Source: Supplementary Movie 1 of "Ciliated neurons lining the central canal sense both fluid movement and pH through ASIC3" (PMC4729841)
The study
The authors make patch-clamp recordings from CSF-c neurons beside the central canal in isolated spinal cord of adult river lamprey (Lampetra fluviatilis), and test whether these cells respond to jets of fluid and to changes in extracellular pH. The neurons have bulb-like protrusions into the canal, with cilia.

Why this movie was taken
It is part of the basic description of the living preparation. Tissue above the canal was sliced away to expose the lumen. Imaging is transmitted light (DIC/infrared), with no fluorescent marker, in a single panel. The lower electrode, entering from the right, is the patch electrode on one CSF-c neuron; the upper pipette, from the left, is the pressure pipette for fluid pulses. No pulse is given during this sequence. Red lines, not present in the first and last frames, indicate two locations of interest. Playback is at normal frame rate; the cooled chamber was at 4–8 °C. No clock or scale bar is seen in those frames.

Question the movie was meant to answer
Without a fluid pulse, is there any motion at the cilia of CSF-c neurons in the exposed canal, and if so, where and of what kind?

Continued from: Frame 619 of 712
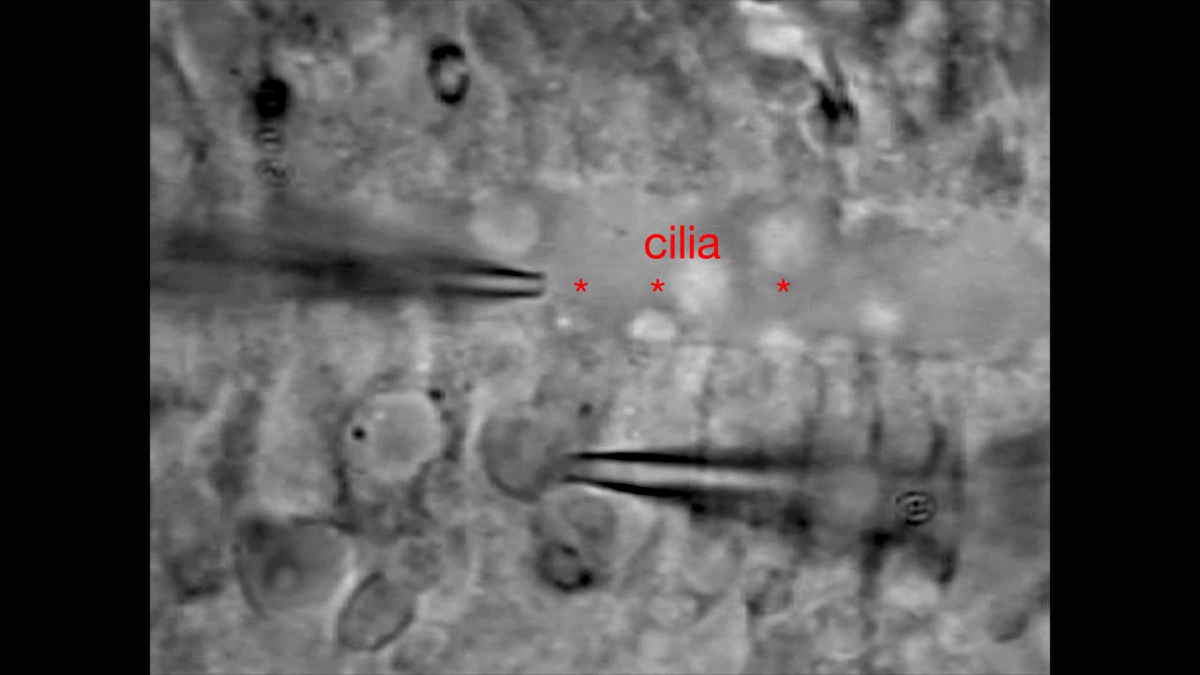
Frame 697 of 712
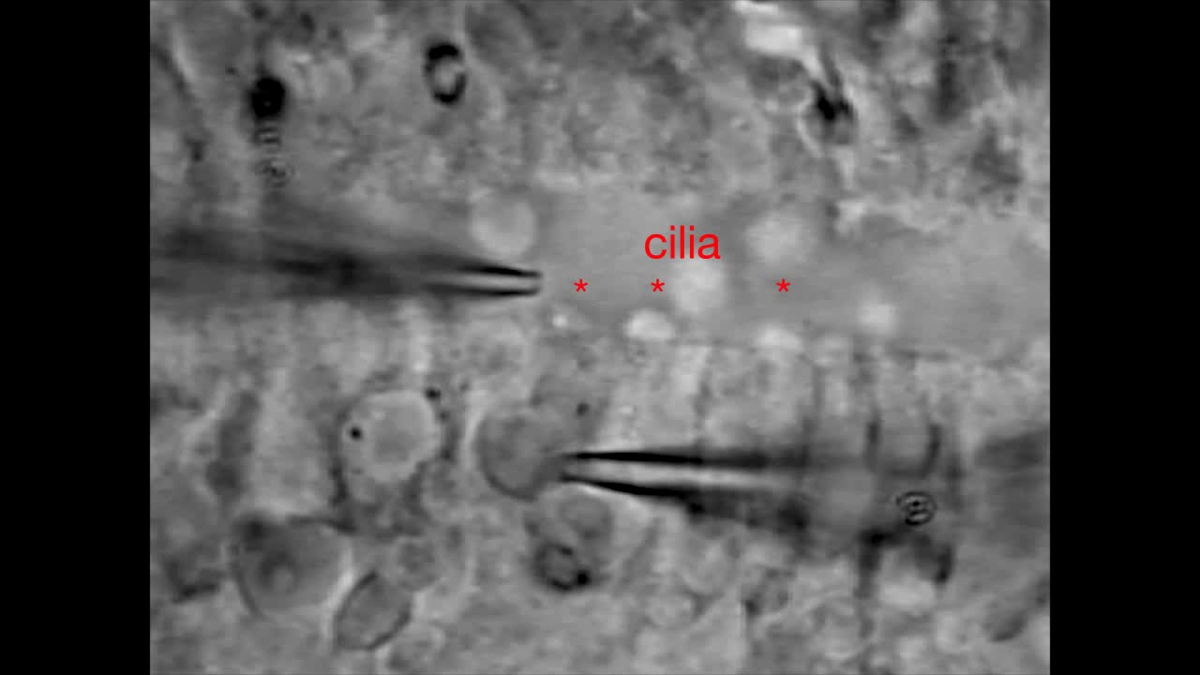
The fleck beside the second marked bulb recurs about seven times in roughly three seconds, keeping its slow, uneven pace, and the other two marked positions remain active. The patched soma, the pale neighbour with its granule, both bulb-like endings and the pipette tips shift the same way along the canal by about three hundredths of a soma's width. Small ring-like specks, probably dirt in the optics, stay fixed, so the preparation and pipettes moved together relative to the camera; no ending bent on its own.

The dark particle beyond the pressure pipette drifts back toward the pipette's side and the opposite wall, then disappears, and a pale spot takes its place. This is probably the same particle leaving the plane of focus. Its winding path shows local circulation and no sustained current.

The neighbour's presumed nucleus and rim keep their size, so if cutting did injure this cell, it is not visibly swelling further. The bulbs' fixed shape and the ongoing ciliary motion together form the baseline for any fluid pulse.

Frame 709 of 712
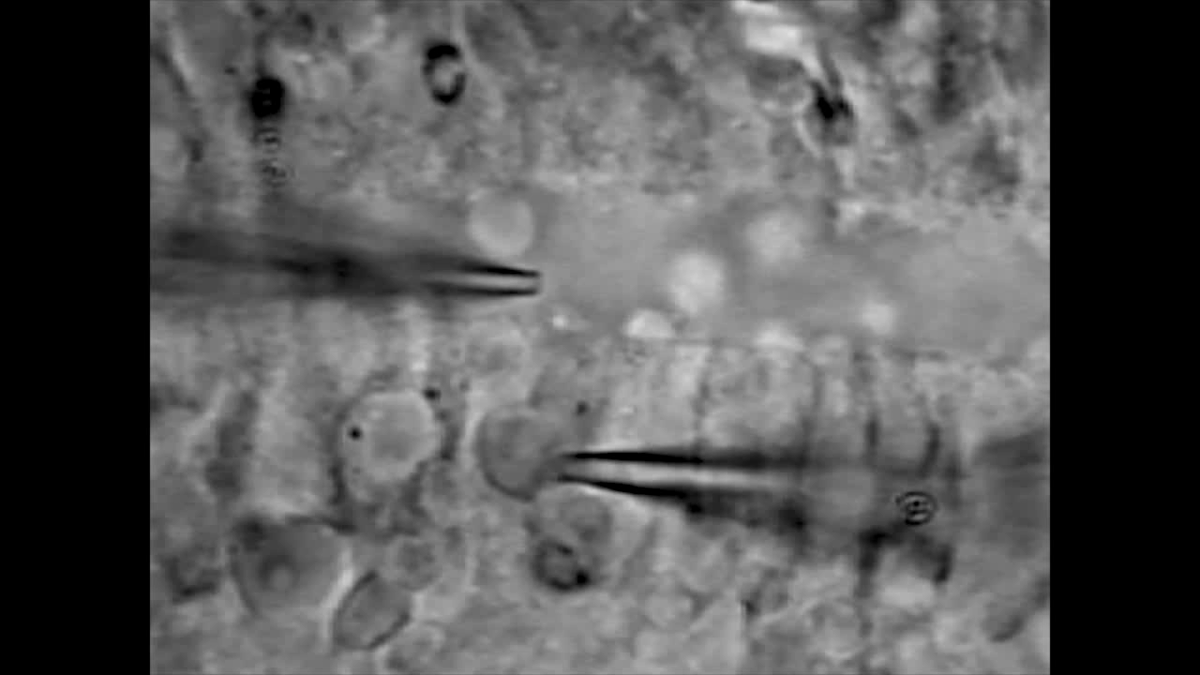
Removal of the authors' cilia marks uncovers the fluid where they stood, and motion goes on there. A dark fleck is present beside the second marked bulb as the interval starts, shifts over the following frames and is gone by its end, within about half a second. The fluid beside the other two former marks still changes more than the tissue. The faint specks that linger briefly at the marks themselves are leftovers from the overlay, not cilia. The two wall bulbs keep their domes, and the patched soma stays seated on its electrode.

The large pale body beside the clearer bulb is now seen whole. It is round, about two-thirds of a soma wide and blurrier than the wall bulbs, so it lies at another depth. It keeps its place, so it is probably tethered, perhaps as the ending of a cell above or below this plane, though no stalk shows.

Without a fluid pulse, then, the movement lies in small structures beside anchored bulbs, best read as beating cilia.

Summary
CSF-contacting neurons keep their somata in the canal wall and send bulb-like endings into the fluid. Throughout this unstimulated sequence small structures beside the endings move again and again, while bulbs, wall and patched soma keep their shapes. The best reading is cilia beating on or near anchored bulbs.

No clock is visible. At an assumed 25–30 frames per second, the 712 frames last about 24–28 s. The authors label the patched neuron by frame 75, two endings by frame 137 and three cilia positions by frame 183; the cilia marks are gone by frame 709.

Tissue and both pipettes drift together along the canal, by about a tenth of a soma's width at frame 413, and are nearly back by frame 525. Brief shared rocking occurs near frames 1–50, 233–250 and 529–547. Across the canal each pipette also creeps on its own by a few hundredths of a soma's width. The patch electrode's small shift between frames 323 and 413 is therefore real, though the soma is not visibly deformed.

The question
Yes, there is motion without a pulse. After removal of the shared drift, the fluid just wallward of each of the authors' three marks changes more than any sampled tissue in the intervals long enough to compare: below the pressure pipette's mouth, beside the clearer bulb and beside the second marked bulb. Two unmarked patches also move: on the wall beneath the pressure pipette's shaft, and near a large pale body farther along the lumen.

The kind of motion is clearest at the second bulb. A dark fleck sweeps over the dome and down toward the wall, away from the pressure pipette, crossing about a quarter of a soma's width in six to eight frames (for example frames 79–85, 117–123, 131–137 and 505–509). Outward sweeps outnumber reversed ones about four to one, so this is not random jitter. Passes come at a median of 12 frames, half of them 10–20 frames apart, or about two per second: repeated, but not a strict clock. Beside the clearer bulb the variation is weaker and faster, near 8–9 frames. Only every second frame was measured, so beats above about six per second could be missed. No whole shaft or return stroke was resolved, and the owner of each cilium is unknown.

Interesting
The moving cilia raise the question of cell type. In lamprey, dopamine-containing CSF-contacting neurons have motile-type 9+2 cilia, but most cilia of somatostatin-containing ones are sensory 9+0 (60 of 70) [PMC8809891]. These may therefore be dopaminergic cells, the minority of somatostatin cells with 9+2 cilia, or ependymal cells. A non-motile shaft pushed by a neighbour is also possible. I am confident of the motion, unsure of the owner. High-speed imaging followed by staining of the same bulbs would decide.

A dark speck beyond the pressure pipette, plain at frame 525, is a drifting particle: it winds within about a third of a soma's width until about frame 670, then probably leaves focus. Another does much the same near frames 303–365. Fluid here circulates gently without streaming along the canal. Cilia, bath flow or a weak leak could drive it; tracking beads with the pipette withdrawn and cilia stopped would separate these.

A grey strip runs from the patched soma toward a small bright body below the pressure pipette's mouth, beside one moving patch. It may be this neuron's process and ending, or a neighbouring ependymal cell. Confidence is low. Filling the cell through the patch electrode would show whether the recorded cell carries a moving cilium, and whether its own beat contributes to its resting activity.

